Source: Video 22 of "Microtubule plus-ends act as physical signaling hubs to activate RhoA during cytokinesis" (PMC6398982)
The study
The authors use live TIRF microscopy of dividing Drosophila S2 cells, flattened on concanavalin A-coated glass, to follow cytokinesis regulators and microtubules and to ask how microtubules help position the cleavage furrow.

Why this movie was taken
It is part of the tests of EB1, a protein that tracks growing microtubule plus-ends. EB1 was depleted by RNAi in cells expressing Dm MKLP1-EGFP (the kinesin-6 subunit of the centralspindlin complex) and Tag-RFP-T-α-tubulin (microtubules). The control RNAi cell is not in this file, as far as the frames show. Panels: top left, microtubules (MT, grey); top right, MKLP1 (grey); bottom left, merge (MKLP1 green, microtubules red); bottom right, clock (min:s), 00:00 to 09:05. One frame every 5 s. It is not stated whether 00:00 is anaphase onset. TIRF shows only what lies close to the coverslip. Parts of neighbouring cells are visible at the edges. Scale bar 5 µm.

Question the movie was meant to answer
Where is MKLP1 found relative to the microtubules over time in a dividing cell depleted of EB1?

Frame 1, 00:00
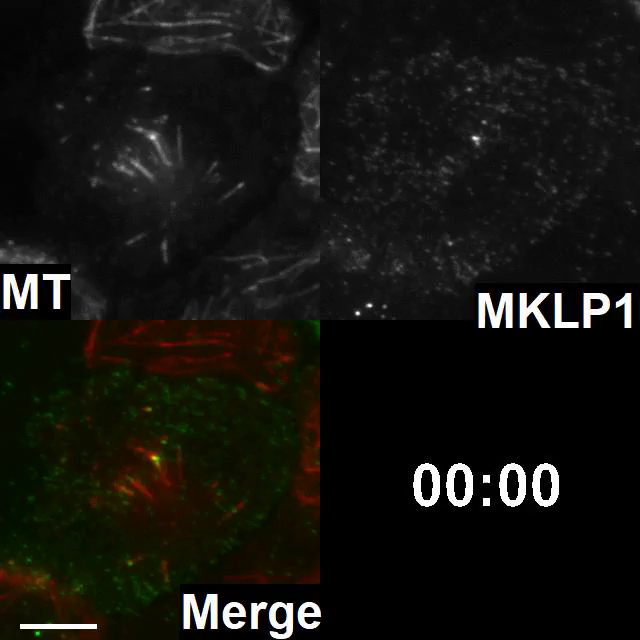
This cell is dividing, and it must place its cleavage furrow midway between the separating chromosomes. Astral and spindle microtubules grow their plus-ends toward the cortex. Centralspindlin, a complex of the kinesin-6 MKLP1 and a RacGAP, can walk toward those ends, bundle antiparallel microtubules and help activate the RhoGEF Pebble/Ect2, which turns on Rho and the actomyosin ring. In other work, Cdk1 phosphorylation restrains centralspindlin until anaphase. EB1 rides growing plus-ends, recruits partners and supports microtubule dynamics, so its depletion asks whether MKLP1 can still reach microtubule tips and gather at the equator without it.

At present MKLP1 has no equatorial enrichment. It is scattered as small, faint puncta across the basal cortex, with one brighter cluster lying on a microtubule bundle. Only short microtubule segments, roughly 1–3 µm long, reach the TIRF layer; they fan out from a centre that probably lies deeper in the spindle. The neighbours keep long microtubules along their bases, as expected of interphase cells. No furrow is visible, so the cell is probably in late metaphase or early anaphase, but without a chromosome marker I can't say which. EB1 loss may contribute to the sparse array, though a mitotic spindle lying above the coverslip would look similar.

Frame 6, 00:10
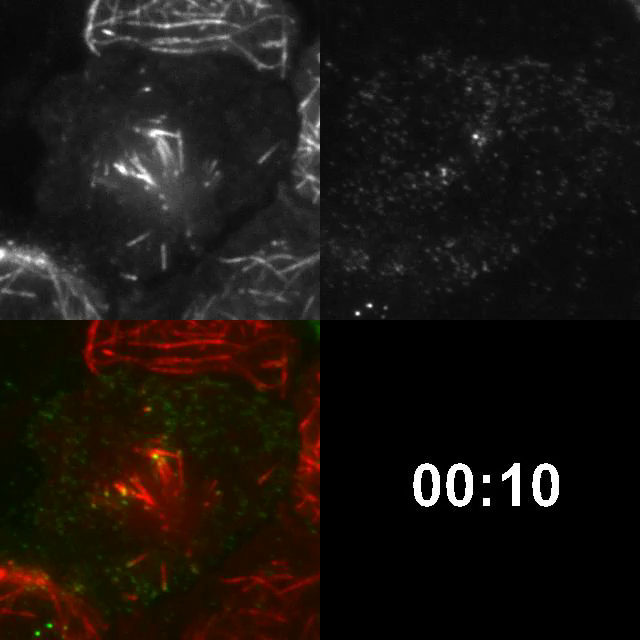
MKLP1 may be starting to load onto more of the astral or spindle microtubules that touch the base of the cell. The first cluster stays on its bundle, and a second, weaker group of puncta has brightened within the neighbouring fan of microtubules. Local capture on the lattice, or motor walking toward plus-ends, could produce this in seconds, but microtubules dipping closer to the glass would look the same. Without tracks of tip growth, I can't say these are plus-ends. Elsewhere MKLP1 remains dispersed, with no equatorial band or furrow.

The microtubules are still turning over despite EB1 depletion: individual segments change length and position between frames, and near the cell edge a short segment lies farther outward by 00:10. Growth with its inner part outside the TIRF layer, sliding, or a different microtubule could explain that. The brighter tubulin signal does not show net assembly, because the interphase neighbours brighten as well.

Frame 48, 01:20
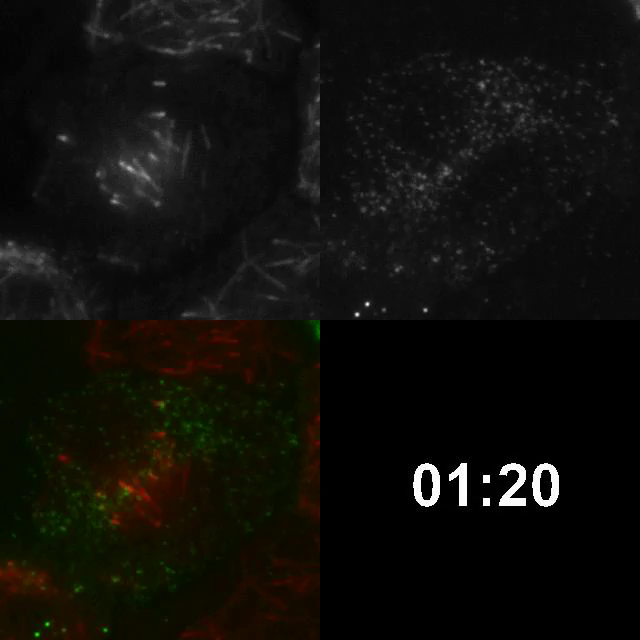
The cell is now gathering centralspindlin at what is probably its equator, so it has most likely entered anaphase, with falling Cdk1 activity releasing the complex. From about 00:30 the scattered MKLP1 puncta gradually condense into two patches, and by 01:20 these join into a broad, ragged band running obliquely across the cell, roughly perpendicular to many of the spindle microtubules. Puncta thin out on both sides of the band, although some persist near the cell margins. Redistribution of existing puncta, or selective binding and loss, would both fit.

MKLP1 overlaps the outer ends of the microtubule fan, probably plus-ends, which suggests motor-driven delivery can continue despite EB1 depletion. Yet much of the band lies where no microtubule is visible, so centralspindlin may be held on the cortex itself, or on microtubules too deep for TIRF. The early bright cluster has dispersed, so it was not a lasting seed. The tubulin drop at 01:20 affects the neighbours too and does not show disassembly. No furrow has formed.

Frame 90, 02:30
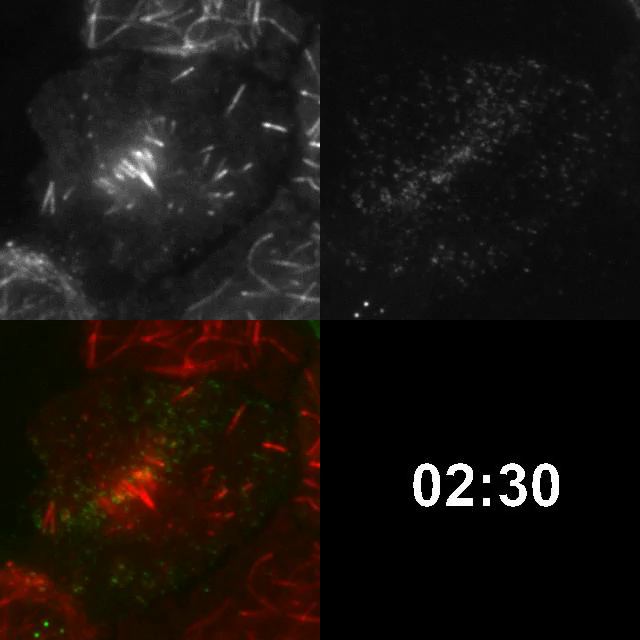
The cell is focusing centralspindlin into a tighter equatorial zone. By 01:40 the flanks of the ragged MKLP1 band have narrowed, from about 2.3 µm at 01:20 to under 2 µm, while the stretch crossing the central microtubule bundles was already about 1.5 µm wide and stays so. The band keeps its position and orientation through 02:30, though one flank loosens again by about 02:00. Puncta still persist near the margins, so clearing is incomplete.

The microtubules remain dynamic without EB1. From about 01:35, short segments come and go well beyond the band, mostly on one side, and they become more numerous from about 01:50; they are probably astral microtubules reaching the basal cortex. They carry little obvious MKLP1 and no clear caps at their ends, so contact with a microtubule isn't enough to accumulate it. In an untreated cell from the same study, bright MKLP1 caps sit on polar as well as equatorial microtubule tips by about 2 min. Loss of EB1-dependent tip recruitment therefore fits better here than a normal restriction to the equator, though that cell is not the matched RNAi control.

Overlap with the central bundles, rather than identifiable tips, makes my earlier inference of delivery to plus-ends weak. Where the band lacks visible microtubules, cortical retention remains plausible. No furrow is evident yet.

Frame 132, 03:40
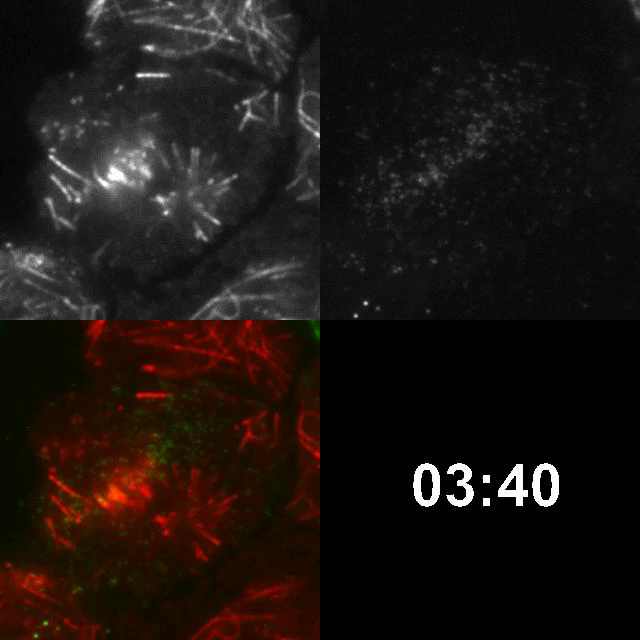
The cell now shows one pole's aster against the base, which supports reading the MKLP1 band as equatorial. From about 03:05, scattered segments on one side of the band give way to a radial array, clear by 03:15 and still present at 03:40. Its microtubules probably radiate from a centrosome above the coverslip; new growth or the aster moving closer to the glass would both fit. Extensive astral assembly therefore remains possible after EB1 depletion, though any defect in growth rate can't be judged here.

These astral microtubules carry little visible MKLP1, even where they point toward the band. Centralspindlin stays on the central bundles and along the microtubule-poor stretch of the equator, so local retention there looks more likely than accumulation on every tip. Puncta outside the band thin out, especially near the polar margins, by redistribution, unbinding or partly bleaching. The band itself has not tightened further, and no clear furrow has formed.

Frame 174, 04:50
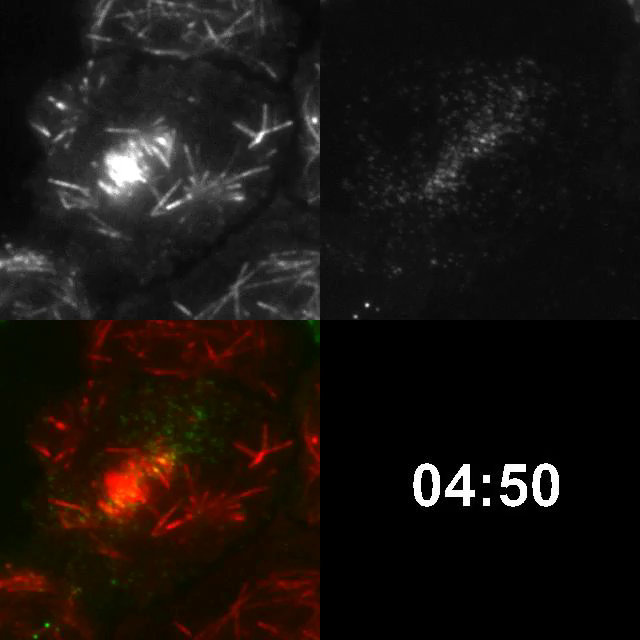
The cell is building up its central spindle and loading more centralspindlin across it. From about 03:45 the microtubule bundles crossing the equator brighten, reaching roughly one and a half times their 03:40 level by 04:15 and holding there, while the neighbours' microtubules do not brighten. This is probably real bundling or the midzone settling closer to the glass. MKLP1 on these bundles brightens by about a third and looks more continuous from 04:25, but its zone stays about 1.5 µm wide, so the complex is accumulating on the bundles rather than being squeezed into a narrower line. As a motor that crosslinks antiparallel microtubules, it could be helping to make this structure as well as marking it. EB1 is evidently not essential for this gathering, though partial depletion could leave some function.

A second, sparser array of segments fans out on the opposite side of the band by 04:15–04:25. With both asters flanking MKLP1, the equatorial reading is much firmer. Their microtubules keep turning over and show no clear MKLP1 caps. Beyond the bundles, the band broadens into puncta where few microtubules are visible, again consistent with cortical retention. No clear furrow has formed.

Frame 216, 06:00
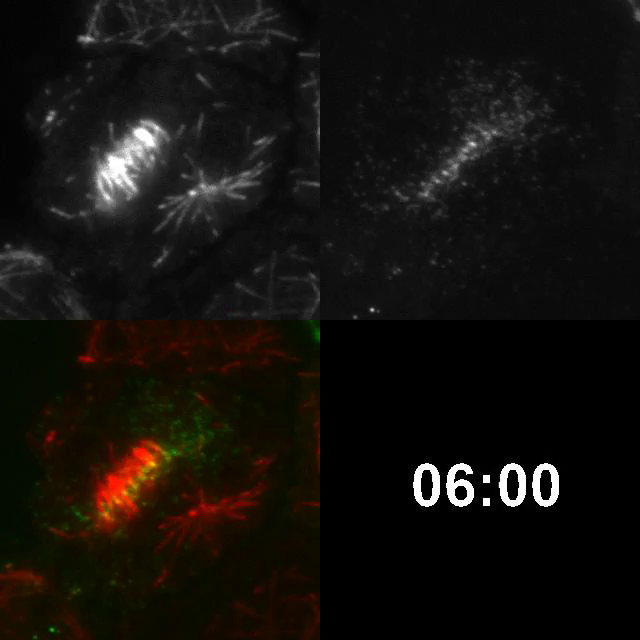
The cell is organising its midzone into a recognisable central spindle. The equatorial microtubules form a row of short, roughly parallel bundles. They can be told apart at 06:00 partly because tubulin is dimmer everywhere, and the row spans much the same stretch of the equator as at about 05:10, so this step looks more like ordering than lengthening. MKLP1 sharpens with it, especially from 05:35, into a thin line of foci crossing the bundles. This fits centralspindlin clustering where antiparallel plus-ends overlap and crosslinking them, a step that evidently can proceed despite EB1 depletion. The line lies toward one side of the bundles, perhaps because one half of the spindle sits closer to the glass.

The nearer aster resolves into a star, probably around its centrosome. Several of its microtubules reach far toward the pole from about 05:10 to 05:45 and are shorter or gone by 06:00, so turnover continues. None gains an obvious MKLP1 cap. Beyond one end of the bundles, MKLP1 remains a broad patch of puncta with almost no visible microtubules, suggesting that alignment on bundles focuses it while the cortex holds it more loosely. No clear furrow is visible.

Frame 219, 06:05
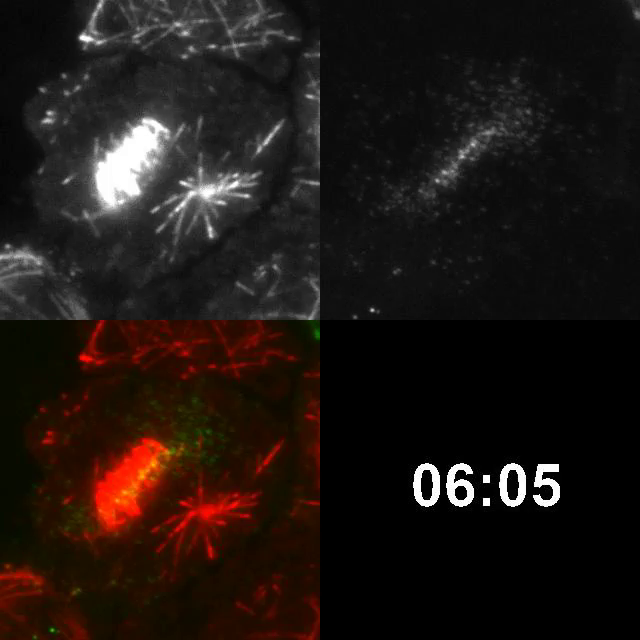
The cell keeps its central spindle and equatorial centralspindlin essentially unchanged over these five seconds, while its astral microtubules continue to turn over. The tubulin jump makes the midzone bundles merge into a solid block, but the neighbours brighten too, so it does not show new assembly or bundling. MKLP1 stays as a line of foci across the bundles and a looser patch beyond their end, consistent with a steady, locally retained pool.

Around the nearer centrosome, several astral microtubules have changed length or position. An isolated segment toward the polar margin now extends closer to the cell edge, while another on the far side of the aster has faded. Growth and shortening would explain these changes, as would microtubules moving in and out of the TIRF layer. None has gained an obvious MKLP1 cap. The brighter background reveals more of the cell margin, including a shallow notch away from the ends of the MKLP1 band, so it is probably not the furrow.

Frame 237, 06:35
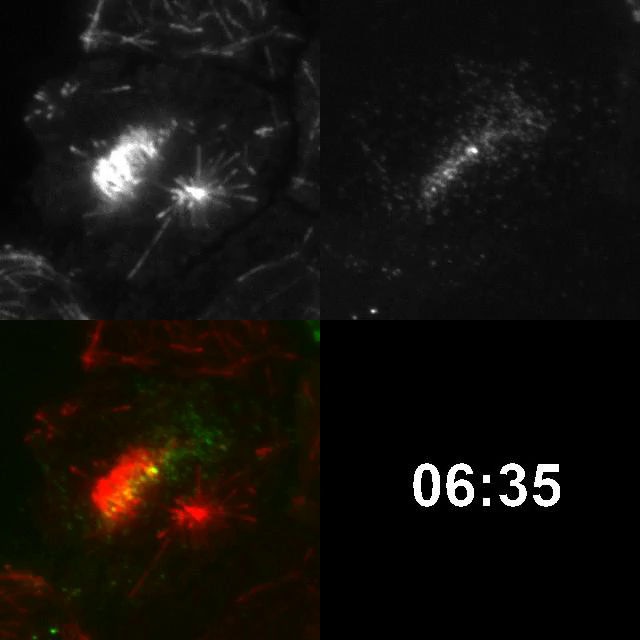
The cell holds centralspindlin at the equator and may be clustering it further on the central spindle. From about 06:10 one MKLP1 focus brightens above the others on the line crossing the bundles, near where they give way to the looser patch; it strengthens until about 06:20 and persists through 06:35. Local self-association of the complex or bundle compaction could concentrate it, although a bundle pressing closer to the glass would too. At the opposite end, puncta trailing beyond the bundles have thinned. The patch with few visible microtubules persists, so cortical retention still fits. The lower tubulin signal at 06:35 also affects neighbouring cells and does not show midzone disassembly.

The nearer aster keeps remodelling. Toward the polar margin, a long isolated segment becomes hooked and then short, consistent with bending and shortening. At 06:35 a microtubule reaches much farther from the centrosome than any did at 06:30, probably too far for growth alone in 5 s, so part of it likely entered the TIRF layer. It has no clear MKLP1 cap. No furrow is evident.

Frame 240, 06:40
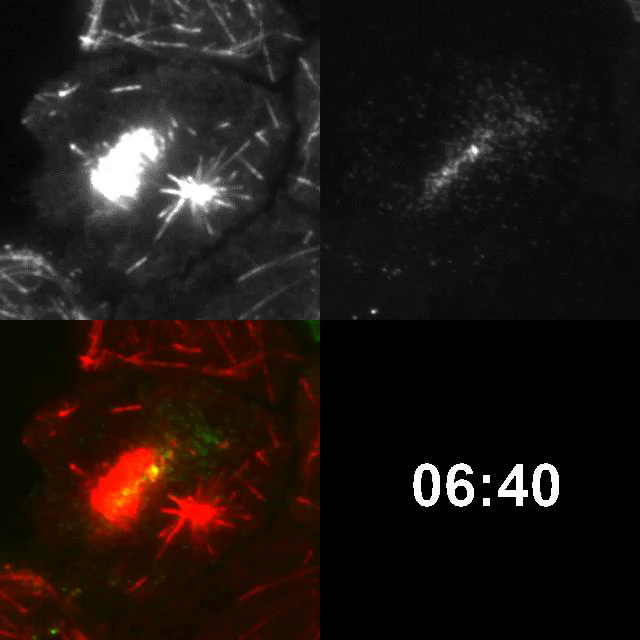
The cell keeps centralspindlin concentrated at its equator while the nearer aster goes on remodelling. The long microtubule that reached toward the cell margin at 06:35 is now interrupted: a short distal piece remains almost where its end was, while a shorter stretch still joins the centrosome. The middle has probably lifted out of the TIRF layer, since microtubules elsewhere show that they dip in and out, but severing or replacement by another microtubule would look the same. The distal piece has no clear MKLP1 cap.

MKLP1 still forms a line across the central bundles, with the bright focus persisting but no stronger, so this looks like maintenance. A few short microtubule segments lie at the border of, or within, the looser equatorial patch. Brief contacts could therefore help supply or stabilise MKLP1 there, although most of its puncta have no visible microtubule and cortical retention still fits. Brighter tubulin, also seen in the neighbours, does not show assembly. No furrow is evident.

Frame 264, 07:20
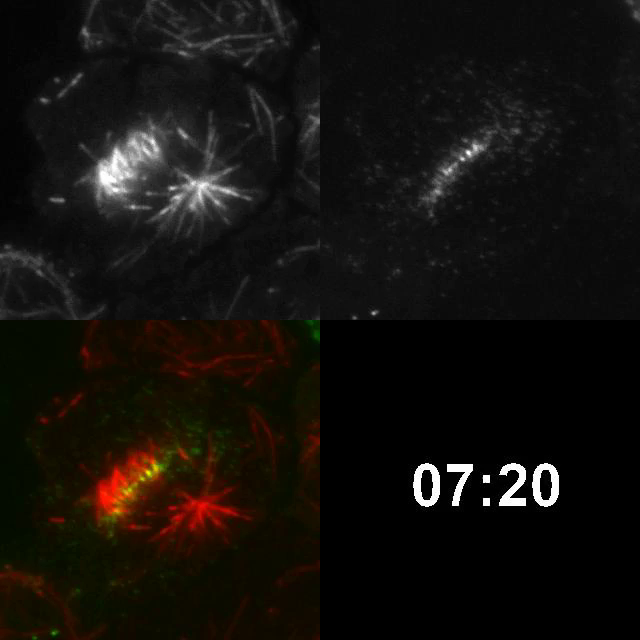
The cell is compacting centralspindlin on its central spindle. By 07:10 MKLP1 has sharpened into a narrow row of several foci, and at 07:20 many of them sit on individual bundles. The single bright focus no longer stands out, so clustering has probably spread to neighbouring antiparallel overlaps, though bundles settling closer to the glass could contribute. The patch beyond their end stays loose and mostly free of microtubules, so focusing still depends on local bundles.

The nearer aster is expanding. The stray distal piece has gone by 06:45, then one microtubule lengthens steadily along much the same path until 07:05, which is better evidence of plus-end growth than the earlier jumps. Other microtubules lengthen toward the cell margin and the near end of the band, so substantial growth persists after EB1 depletion. None gains an obvious MKLP1 cap, even near the equator. The tubulin drop at 07:20 also affects the neighbours. No clear furrow is visible.

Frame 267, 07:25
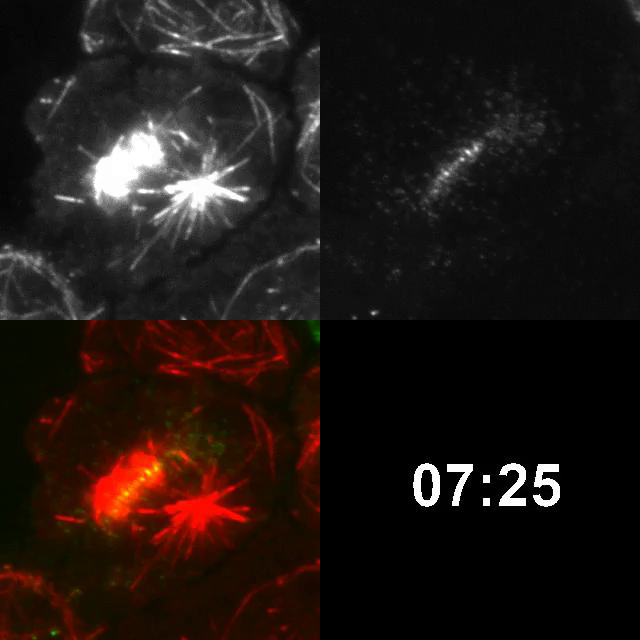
The cell holds centralspindlin in the same two-part equatorial pattern while its astral microtubules keep remodelling. MKLP1 remains a row of foci across the central bundles, slightly dimmer but no wider, and a loose patch beyond their end. The bundles merge into a solid block because tubulin brightens everywhere, neighbours included, so this is not new assembly.

Around the nearer centrosome, the long microtubule pointing toward the patch side has shortened or lifted away from the glass. Another now runs more continuously toward the cell margin, and one aimed at the midzone nearly reaches the bundles. Brightening makes some of these look longer, so growth is only one explanation. None has a clear MKLP1 cap.

A few segments now cross or border the loose patch, including one not seen five seconds earlier. They could briefly supply or stabilise MKLP1 there, but its puncta don't visibly realign along them, so cortical retention still fits. No clear furrow is visible.

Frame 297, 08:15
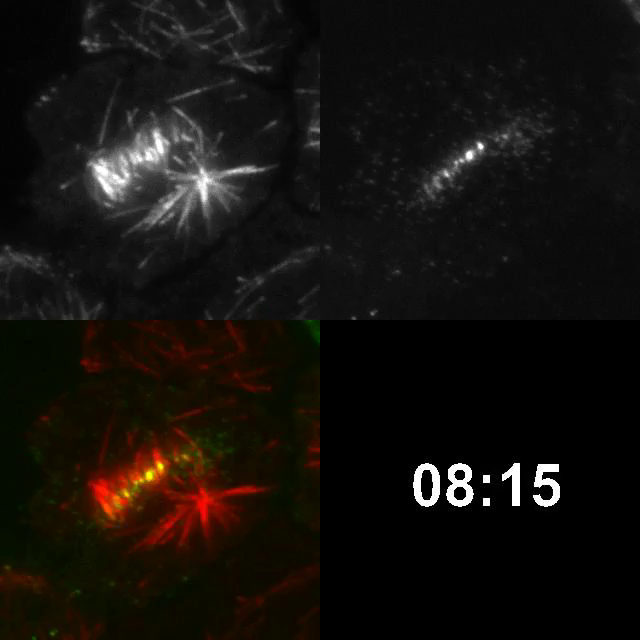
The cell is concentrating centralspindlin further on its central spindle, and the focused zone is lengthening along the equator. MKLP1 foci stay fairly steady until about 07:40, then strengthen; by 08:15 the two brightest sit on bundles near the loose patch. Clustering on antiparallel overlaps would explain this, though bundles pressing closer to the glass could contribute.

The patch itself has narrowed, its inner part clearly so from about 08:05, and now nearly continues the line, with short microtubules reaching into its inner end. That suggests microtubules can help align its more loosely held MKLP1, so it may be less independent of them than I inferred. Its outer part still shows few.

The nearer aster sends a fuller fan past the end of the bundles opposite the patch from about 07:50, and long microtubules come and go on the far polar side, all without obvious MKLP1 caps. Growth thus continues despite EB1 depletion. The tubulin drop at 08:15 is shared by the neighbours. No clear furrow is visible.

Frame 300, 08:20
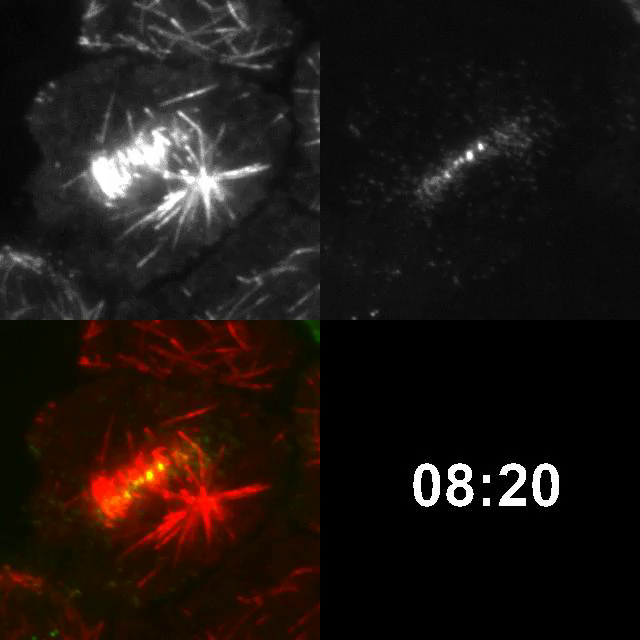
The cell holds centralspindlin at its equator, and the aster microtubules near the looser patch keep remodelling. The two strongest MKLP1 foci stay on the same central bundles without strengthening, which points to a retained pool rather than further clustering. The inner part of the patch, next to the bundles, stays narrow, while its outer part is broader and more diffuse than at 08:15. Focusing therefore still seems firmest where short microtubules reach in, and only the outer narrowing may have been brief fluctuation.

One bent microtubule can now be followed from near the centrosome past the patch, but MKLP1 does not visibly line up along it or cap its end. A segment toward the far pole lies closer to the midzone at both ends; sliding could do this, as could shortening at its outer end while more of its inner part entered the TIRF layer. A segment near the margin of the nearer pole looks brighter, but its outer end has not advanced. The neighbours' tubulin also brightens, so neither this nor the merged bundles show assembly. No clear furrow is visible.

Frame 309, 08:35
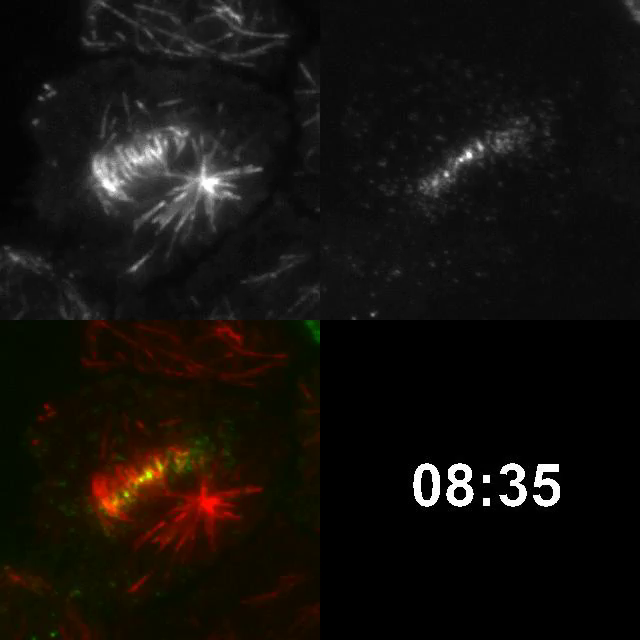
The cell keeps redistributing centralspindlin along its central spindle while the midzone bundles appear to extend into the looser patch. Of the two strong MKLP1 foci, the one nearest the patch fades by about a quarter between 08:20 and 08:35, while the other stays bright and a focus farther along the row strengthens slightly. MKLP1 on individual bundles is therefore less stable than I suggested at 08:20, although the row as a whole is retained. Bundles now curve into the patch's inner end, where MKLP1 looks denser, which supports local microtubules helping to gather it; the outer part still shows few.

Near the far pole, the isolated segment shortens from one end at each step while its other end stays nearly put. That favours depolymerization over the sliding I considered. The segment near the nearer pole's cell margin reaches about 1 µm farther out between 08:20 and 08:30, by growth or sliding, then stops. The bent microtubule by the patch breaks up or leaves the TIRF layer. None shows an MKLP1 cap. The neighbours share the tubulin drop at 08:35, and no clear furrow is visible.

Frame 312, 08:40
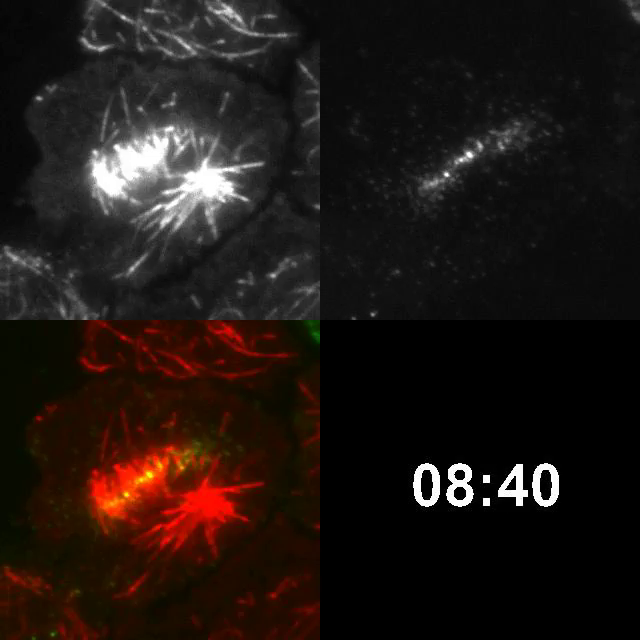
The cell holds centralspindlin along its equator while aster microtubules go on exploring the cortex. The same MKLP1 foci sit on the central bundles, and the inner part of the looser patch remains narrow and in line with the row, as it has been since about 08:05, so this alignment next to the bundles looks lasting. The outer part of the patch stays loose and varies from frame to frame. The neighbours' tubulin brightens too, so the merged midzone does not show assembly.

The segment near the nearer pole's cell margin, which I said had stopped, now reaches farther outward while its inner end stays roughly in place. This favours plus-end growth over sliding, although the brighter signal may reveal a previously dim tip. On the far side of the patch, a short stub has become a longer segment pointing away from the equator; growth or entry into the TIRF layer would fit. The isolated segment near the far pole continues to shorten. None carries an obvious MKLP1 cap, and no clear furrow is visible where the equator meets the now better-revealed margin.

